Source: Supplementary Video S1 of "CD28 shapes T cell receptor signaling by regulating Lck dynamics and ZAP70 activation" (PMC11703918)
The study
The authors place live Jurkat T cells and mouse primary T cells on coated coverslips and film fluorescently tagged signalling proteins at the contact surface. They compare TCR stimulation alone (anti-CD3 antibody) with TCR stimulation plus CD28 co-stimulation, looking at TCR microclusters, submicron signalling assemblies that form during T cell activation.

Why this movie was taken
It is the TCR-stimulation-alone condition, with the coverslip coated with anti-CD3 only. The Jurkat cells transiently express TCRζ-Emerald (green, a chain of the receptor) and ZAP70-Apple (red, a cytoplasmic tyrosine kinase that can bind the receptor chains). Overlapping green and red appear yellow. TIRF microscopy shows only fluorescence close to the coverslip. Single two-colour panel; 120 frames, one every 3 s (about 6 min), played at 5 frames/s. Imaging was at 21°C, chosen to slow the molecular events enough to time them. Scale bar 5 µm.

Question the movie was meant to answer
When and where do TCRζ and ZAP70 appear at the contact surface on anti-CD3 alone, and how do their timings compare?

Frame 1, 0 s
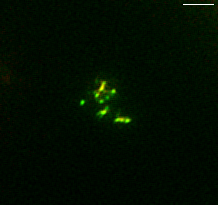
A Jurkat T cell is making its first small contacts with a surface that mimics antigen. Anti-CD3 on the glass binds and clusters the T cell receptor, whose ζ chains carry paired tyrosines (ITAMs) in the cytoplasm. From other work, the kinase Lck phosphorylates these ITAMs, and cytosolic ZAP70 then docks on them through its tandem SH2 domains, becomes activated and phosphorylates LAT and SLP-76. TCRζ-Emerald therefore reports where receptor is gathered, and ZAP70-Apple in the same spot suggests, without directly showing, that the ITAMs there are phosphorylated. Without a CD28 ligand, the experiment asks how closely ZAP70 follows the receptor.

The cell has not spread yet: it touches down only at separate spots and short streaks scattered over about 8 µm, probably the tips and sides of microvilli or ruffles, with dark gaps where membrane is likely still beyond TIRF range. Several contacts, notably the elongated ones, already hold both proteins, whereas an isolated spot at the edge and a few small ones hold mainly TCRζ. These may be younger contacts awaiting ZAP70, or the kinase may be too faint to detect. Because recruitment has begun in places, the delay must be measured at contacts that form later.

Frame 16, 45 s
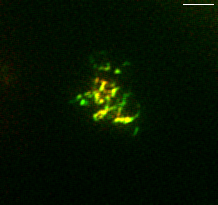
The T cell is spreading by adding new contacts, and at many of them receptor gathers before ZAP70. The footprint grows from about 8 to 13 µm at its longest, while the original contacts stay in place, as expected if surface-bound anti-CD3 pins the receptors. Spreading is probably driven by actin pushing membrane onto the glass, though actin is not labelled.

An arc of contacts beyond the upper cluster appears by 15 s holding mostly TCRζ, and some of its spots gain ZAP70 over the next 10–30 s. Small central spots that began mainly as TCRζ also fill with kinase, and the older core becomes relatively ZAP70-rich, consistent with accumulating phosphorylated ITAMs. The newest streaks at the edge are still mainly TCRζ. This supports a real delay, although faint early ZAP70 could be missed.

The isolated edge spot remains TCRζ-dominated after 45 s, so youth alone does not explain it; Lck access or phosphatase exclusion may differ there.

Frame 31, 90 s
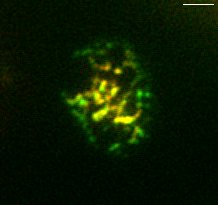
The T cell keeps spreading in a rim of new contacts, and ZAP70 follows the receptor outward with a lag of tens of seconds. The footprint reaches about 19 by 15 µm and becomes rounder, while the older contacts hold their positions with no clear inward flow, consistent with anti-CD3 pinning the receptors.

The streak beside the core and the one at the lower edge, mainly TCRζ at 45 s, visibly gain kinase by about 75–90 s. Contacts that appeared around 60–66 s along the flanks and far edge still hold mostly TCRζ, so a lag of about 30 s or more is common here. In other Jurkat cells on anti-CD3 the lag averaged about 27 s at 21°C and about 10 s at 37°C (PMC6336795), so the cool temperature probably lengthens it.

The upper contacts shift further toward ZAP70. Kinase signal there rises while TCRζ signal holds steady, so this is a real gain and not Emerald bleaching. Each receptor complex carries ten ITAMs, so kinase can keep loading onto receptor already gathered. The stubborn TCRζ-rich spot persists beside neighbours that have gained ZAP70, so local differences, not just age, still seem to matter.

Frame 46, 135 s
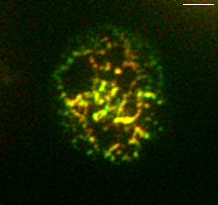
The T cell has nearly completed a continuous rim of contact, and ZAP70 fills in behind it. The footprint reaches about 22 by 18 µm, and between about 96 and 114 s the edge bridges the last large indentation. This encloses a dark patch where membrane probably still arches above TIRF range.

The lower-edge streak and the strip along one flank, mainly TCRζ at 90 s, gain kinase by about 105–114 s and hold both proteins by 135 s. The opposite flank's spots, present since about 60–66 s, still look TCRζ-rich at 105 s but clearly hold both by about 120–130 s, so full conversion there takes nearly a minute. The newest rim is still mostly TCRζ, with only a trace of kinase around the new gap by 135 s.

Kinase in the oldest core levels off near 95–100 s and then slips slightly while TCRζ stays constant, whereas the upper contacts keep gaining ZAP70. The core may be starting to lose kinase as ITAMs are dephosphorylated or ZAP70 is released, but the change is small and Apple bleaching could contribute. One old core streak looks hollow once the image sharpens after about 108 s. It was already hollow before focus softened near 57 s, so its shape is no sign of new receptor loss.

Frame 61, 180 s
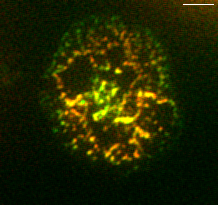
The T cell now has three age-ordered zones. The newest rim holds mainly TCRζ, a ZAP70-rich belt lies behind it, and much of the oldest core is relatively TCRζ-rich again. Spreading continues to about 25 by 23 µm, and older contacts stay put.

The arc around the first enclosed dark patch, formed around 96–114 s, brightens in ZAP70 from a trace at 135 s and is clearly kinase-rich by 180 s. Kinase there trails receptor by about 25 s at first detection and about 35 s at half its level. Lower-edge contacts convert over the same period. On the flank whose spots were slow to load, those spots are now kinase-rich, and the rim that formed beside them around 120–130 s gains clear kinase by about 165–180 s, some 45 s behind its receptor. A new TCRζ-dominated loop on that side, visible from about 156 s, encloses another gap, and its root already holds ZAP70.

The core's kinase signal has slipped by roughly a tenth from its peak at steady TCRζ while the belt loads, suggesting that ITAM phosphorylation or ZAP70 retention declines locally with age. Uniform Apple bleaching alone cannot explain this, though older contacts with little kinase exchange could bleach more. The stubborn spot remains TCRζ-rich beside loaded neighbours.

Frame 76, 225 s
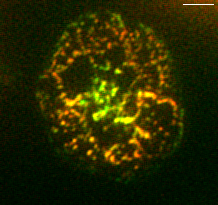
The T cell's ZAP70-rich zone moves outward as the kinase catches up with receptor already at the rim. The TCRζ-dominated loop visible from about 156 s loads progressively from its root. Its near arc holds clear ZAP70 by about 186–192 s, its far side by about 204–210 s, and the whole loop is kinase-rich by 225 s, so kinase trails receptor there by about 40 s. On the flank opposite the loop, the outer spots follow by about 204–216 s, as does the rim outside the first enclosed gap. Spreading continues more slowly, to about 28 by 24 µm, and a fresh TCRζ-rich arc forms beyond the loop from about 190 s, so the receptor-first order still holds while the receptor-only rim narrows.

At the belt's inner side, a bright spot and short arc above the core shift toward TCRζ, and a nearby ZAP70-rich strand dims. Their receptor signal stays steady, so these are losses of kinase signal at fixed receptor. The outward wave probably reflects ITAM phosphorylation followed by dephosphorylation or kinase release, though Apple bleaching could contribute. The stubborn spot remains TCRζ-rich.

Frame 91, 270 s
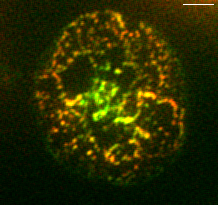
The T cell has nearly stopped spreading, so ZAP70 is now catching up with receptor at most of the remaining rim. The footprint stays close to 28 by 25 µm, and only faint TCRζ-dominated membrane is added, mainly along the lower edge. The TCRζ-rich arc beyond the loop loads steadily, reaching about half of its kinase level near 230 s and visibly holding both proteins by about 240–252 s, roughly 35 s behind its receptor. The uppermost rim converts over the same period, and spots on the flank opposite the loop become kinase-rich.

Behind this front, ZAP70 declines in the inner upper belt: strands and spots that were kinase-rich at 225 s dim and shift toward TCRζ, as does the inner strand of the lower loop. These losses outlast a brief whole-field dip in ZAP70 signal at 258 s. Gain at the edge alongside loss farther in fits a transient kinase-bound state, probably ended by ITAM dephosphorylation or ZAP70 release, although local Apple bleaching remains possible. The core and the stubborn spot beside it remain TCRζ-rich and in place, so receptor persists where kinase signal is low.

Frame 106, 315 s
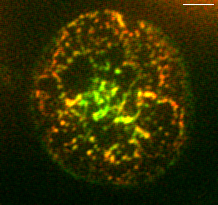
The T cell is close to its full spread, and the ZAP70 front has now reached nearly all the rim. The footprint gains only a faint TCRζ-dominated fringe along both flanks and the lower edge, and is now about 28 by 26 µm. The lower-edge contacts that held mainly TCRζ at 270 s gain ZAP70 between about 288 and 315 s, roughly 25–40 s after their receptor, though both signals are faint there. The arc beyond the loop and the contacts on the flank opposite the loop grow more kinase-rich, so receptor still leads ZAP70 even as the cell stops adding membrane.

The inner side continues to lose kinase. The bright spot above the core becomes more purely TCRζ, and several older belt spots fade, and on average the oldest contacts have lost the most. The thick streaks beside the loop still look ZAP70-rich, which may mean that some clusters rebind kinase, but they are bright enough to saturate the image, so a moderate loss there would be hidden. The core remains in place and TCRζ-rich, with no visible centripetal transport, consistent with receptors held by fixed anti-CD3.

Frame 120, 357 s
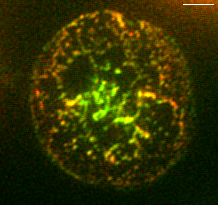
The T cell has almost stopped spreading, and ZAP70 is loading onto the last receptor-first membrane. The footprint holds near 28 by 26 µm, with the flank opposite the loop filling out into a thin, continuous rim. The thin margin along the lower edge and its loop side, mainly TCRζ at 315 s, gains kinase from about 330–351 s and holds both proteins by 357 s, so a lag of roughly 25–35 s persists to the end.

Behind the rim, the kinase-bound state keeps fading. The ZAP70-rich strand above the large loop breaks up and dims, and the lower loop shifts toward TCRζ, while receptor signal at both stays steady. Overall ZAP70 signal flickers between frames and Apple may bleach, so small losses are uncertain. The streaks beside the large loop still look kinase-rich, although the thinner one below it has begun to dim.

The core and the spot above it stay in place and TCRζ-rich. On anti-CD3 alone, this cell therefore shows receptor first, ZAP70 tens of seconds later, then, at many older contacts, probable kinase release while receptor remains pinned.

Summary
The T cell spreads over anti-CD3 by adding contacts where receptor gathers first and ZAP70 loads later. From other work, Lck phosphorylates ITAMs on the clustered receptor's ζ and CD3 chains, and ZAP70 docks on them through its tandem SH2 domains. At 0 s the cell touches at spots and streaks over about 8 µm, several already holding both proteins. The footprint reaches about 19 by 15 µm at 90 s and 25 by 23 µm at 180 s, then nearly stops near 28 by 26 µm after 270 s.

Each new rim appears mainly as TCRζ and gains kinase, so a ZAP70-rich zone moves outward and reaches nearly the whole edge by 315–357 s. Kinase in the oldest core peaks near 95–100 s and is clearly falling by 180 s, and inner belt contacts follow after about 200 s. The receptor clusters keep both their positions and their TCRζ signal, probably pinned by fixed antibody, so fading ZAP70 does not reflect receptor departure. ITAM dephosphorylation or kinase release is more likely.

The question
TCRζ appears first, at each advancing edge, and ZAP70 follows at the same contacts. Across about 150 contacts, kinase becomes detectable a median of about 21 s after receptor and reaches half its level about 36 s after receptor does (most contacts 27–45 s, the slowest about a minute). Frames between 90 and 180 s show this best: the lower-edge streak, the flank spots and the arc around the first gap go from mainly TCRζ to kinase-rich. Earlier work on Jurkat cells under the same kind of conditions found about 27 s at 21°C and about 10 s at 37°C (PMC6336795).

The movie answers the order and place clearly for this cell, but the lag less exactly. Faint ZAP70 is cut off by the display and bright contacts saturate. The earliest contacts were already loaded at 0 s; either they are older, or they loaded almost at once, as reported for microclusters formed before calcium flux (PMC7870797). This movie alone cannot show how CD28 changes the timing. In the companion anti-CD3 plus anti-CD28 movie the half-level lag is shorter, about 21 s, but the detection lag is the same, and each condition is one cell.

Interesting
First, ZAP70 signal declines at many old contacts while receptor stays. Contacts formed in the first minute end near half of their peak kinase signal, and those formed at 120–150 s near three quarters, with wide spread. I am fairly sure of the pattern but less sure of the cause, because Apple bleaches with age too where kinase does not exchange. In the CD28 movie old contacts lose only about 15% and then level off, which argues against bleaching alone if the illumination was the same. Thick streaks beside the large loop seem to keep kinase, but saturation could hide a loss. Swapping fluorophores, imaging less often, FRAP and phospho-ζ staining would test this.

Second, one spot at the edge of the first footprint stays TCRζ-rich from 0 to 357 s beside loaded neighbours and shows no clear ZAP70 peak of its own. It may lack active Lck or retain CD45, or it may be a receptor-bearing vesicle or a fluorescent particle. A similar bright, lasting TCRζ-dominated dot appears in the CD28 movie, so it is not peculiar to missing CD28. Confidence in any cause is low. Imaging Lck and CD45, with surface-receptor labelling, would help.

Third, the rim encloses dark gaps, one about 4–5 µm wide, that persist from about 114 s to the end. Membrane may arch there, or touch without enough receptor to see. The gap is slightly brighter than the glass outside the cell, as expected if the cell lies over it. I am confident the gaps persist, but not why. A membrane dye or interference reflection imaging would distinguish these.

